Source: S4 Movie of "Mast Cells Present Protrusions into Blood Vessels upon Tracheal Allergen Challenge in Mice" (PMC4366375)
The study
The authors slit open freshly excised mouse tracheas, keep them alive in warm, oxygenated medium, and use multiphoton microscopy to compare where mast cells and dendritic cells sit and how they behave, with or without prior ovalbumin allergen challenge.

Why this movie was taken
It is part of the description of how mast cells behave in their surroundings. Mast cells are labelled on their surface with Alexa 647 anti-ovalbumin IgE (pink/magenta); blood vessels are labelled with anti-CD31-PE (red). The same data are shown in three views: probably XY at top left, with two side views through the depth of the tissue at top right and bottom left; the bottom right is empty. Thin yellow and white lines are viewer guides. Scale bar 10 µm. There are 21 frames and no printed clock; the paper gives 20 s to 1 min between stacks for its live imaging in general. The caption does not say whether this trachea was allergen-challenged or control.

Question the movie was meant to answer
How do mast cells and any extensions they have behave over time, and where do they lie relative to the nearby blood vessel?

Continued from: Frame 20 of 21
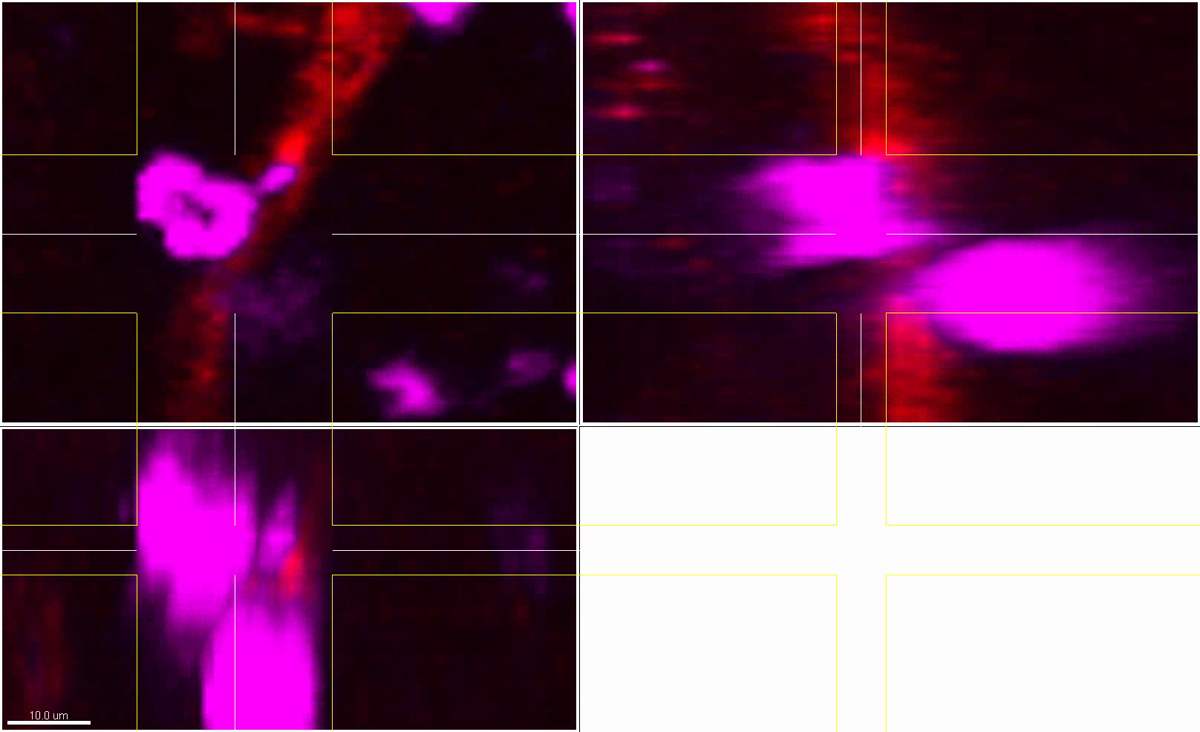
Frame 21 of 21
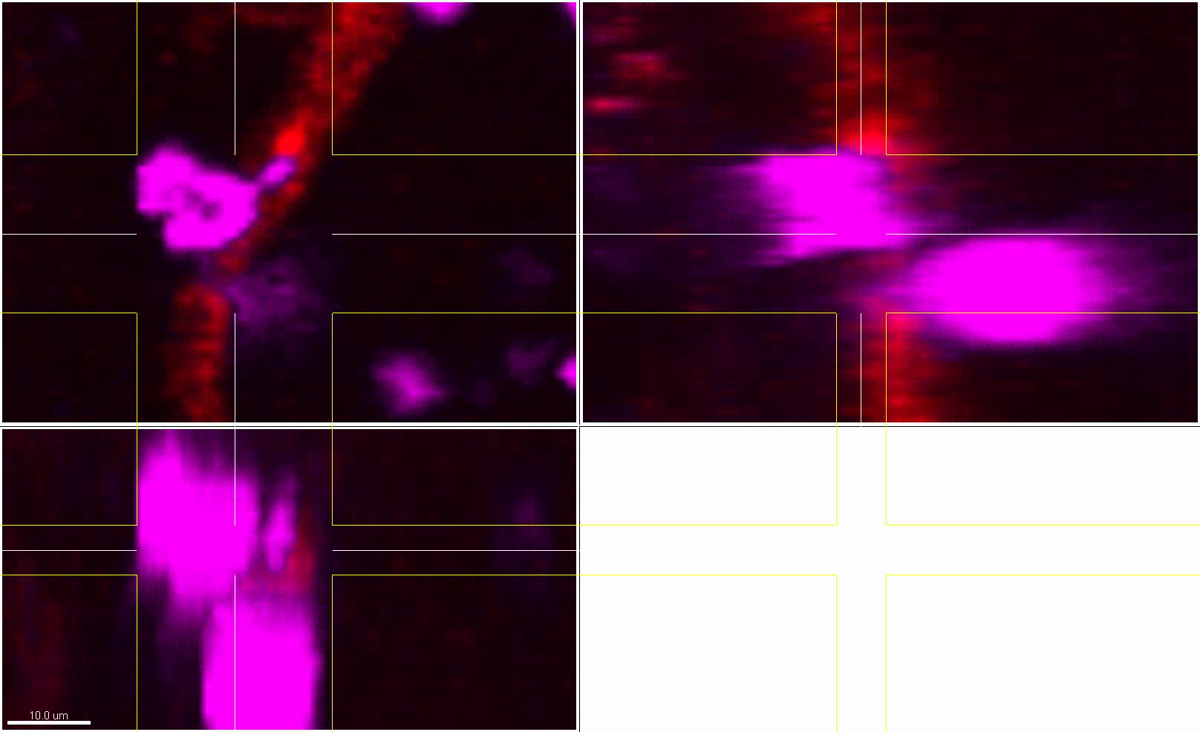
The mast cell ends the movie still anchored to the microvessel, with its short process still joined to the body and reaching over the endothelium. Cell, vessel and neighbours shift sideways together by about 1 µm and in depth by a similar amount, so the tissue is carrying them again. A notch in the margin away from the vessel, shallow in earlier frames, now cuts about 2 µm into the body and the unlabelled interior breaks into smaller gaps. The notch may be local infolding of the surface, but at this slightly different level neither change is clear evidence of further reshaping.

CD31 becomes slightly stronger and wider along the lower vessel in the section, as the depth shift brings the section nearer its middle. The recovery is small beside the long decline, and the side views keep dimming, so bleaching remains the main explanation for the weak label, with plane change adding short-term swings; constriction is not needed.

The process looks slimmer, and in side view faint CD31 lies mainly along one side of its tip, which may only reflect how little label is left. Overall, the movie supports a sessile perivascular cell maintaining a vessel-directed extension, with at most small surface changes. Close association with the wall is clear; neither indentation nor entry into the lumen is demonstrated.

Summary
Mast cells hold IgE on surface FcεRI, arming them for allergen. Beside vessels they could act on endothelium and perhaps collect circulating IgE, as skin mast cells do by extending processes across the vessel wall [PMC5996070]. Here, a mast cell about 15 µm across stays on a CD31-labelled microvessel for all 21 frames, roughly 7–20 minutes if the paper's general stack interval applies. A second sits at another depth, on the opposite side of the vessel.

In frames 1–11 (about 3–10 minutes), cells and vessel shift together by a few micrometres, mostly back and forth in depth between two levels, so the tissue moves and the cells do not crawl. An IgE-positive patch over the vessel is linked to the body by a weak, narrow bridge from the start, easier to see once CD31 thins. This process, about 5 µm long, persists to the end while the body changes shape: a pointed corner blunts by frame 8, a lobe of about 2–2.5 µm appears at frame 14 and is withdrawn by frame 17, and a shallow notch away from the vessel deepens by frame 21. The body keeps its IgE-positive outline, with no visible sign of degranulation. CD31 falls steadily to about a third of its starting signal in the side views, probably through bleaching; depth shifts add swings within the section.

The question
The movie answers it partly. It clearly shows that this mast cell is sessile for the recorded minutes: frames 1, 11 and 21 place it at the same stretch of vessel once tissue drift is discounted. It also shows a short, vessel-directed process that persists, with its link to the body best seen in frames 11, 12, 14, 20 and 21. Slow migration, or probing faster than the stack interval, could be missed.

The process's exact relation to the vessel is less clear. Frames 7, 11 and 17 place its tip toward one face of the vessel with CD31 beside and beneath it, which fits contact, a groove in the wall or entry. The side views appear to combine about 18 µm of tissue, so CD31 seen next to the tip need not touch it. With depth blur, bright signal and an unresolved lumen, entry is neither shown nor excluded.

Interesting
1. The process lasts through the movie, so it may be an adhesive foot or an IgE-sampling structure rather than a brief probe. Persistence is well supported; function is a guess. Labelling the lumen with dextran and the basement membrane would locate the tip, and intravascular labelled IgE in a live mouse would test uptake.

2. By frames 17 and 21, the strongest CD31 in the section lies next to the process tip while the vessel elsewhere is dim. Endothelium there could be folded or enriched in CD31 at a contact. Confidence is low: the vessel slopes by about 5 µm in depth across the field, so its lower stretch lies farther from the section, and bleaching makes that difference visible. A junction marker such as VE-cadherin, with higher-resolution depth imaging, would distinguish them.

3. The body extends and withdraws a lobe within a few frames while the process stays, suggesting cortical remodelling around a stable anchor. Confidence is moderate for the lobe, because the opposite margin at the same depth hardly moved as it appeared, and low for the later notch and margin changes, given drift and fading label. Drift-corrected volumes with a membrane reporter, with and without actomyosin or integrin inhibitors, would test it; allergen could show whether activation changes it.

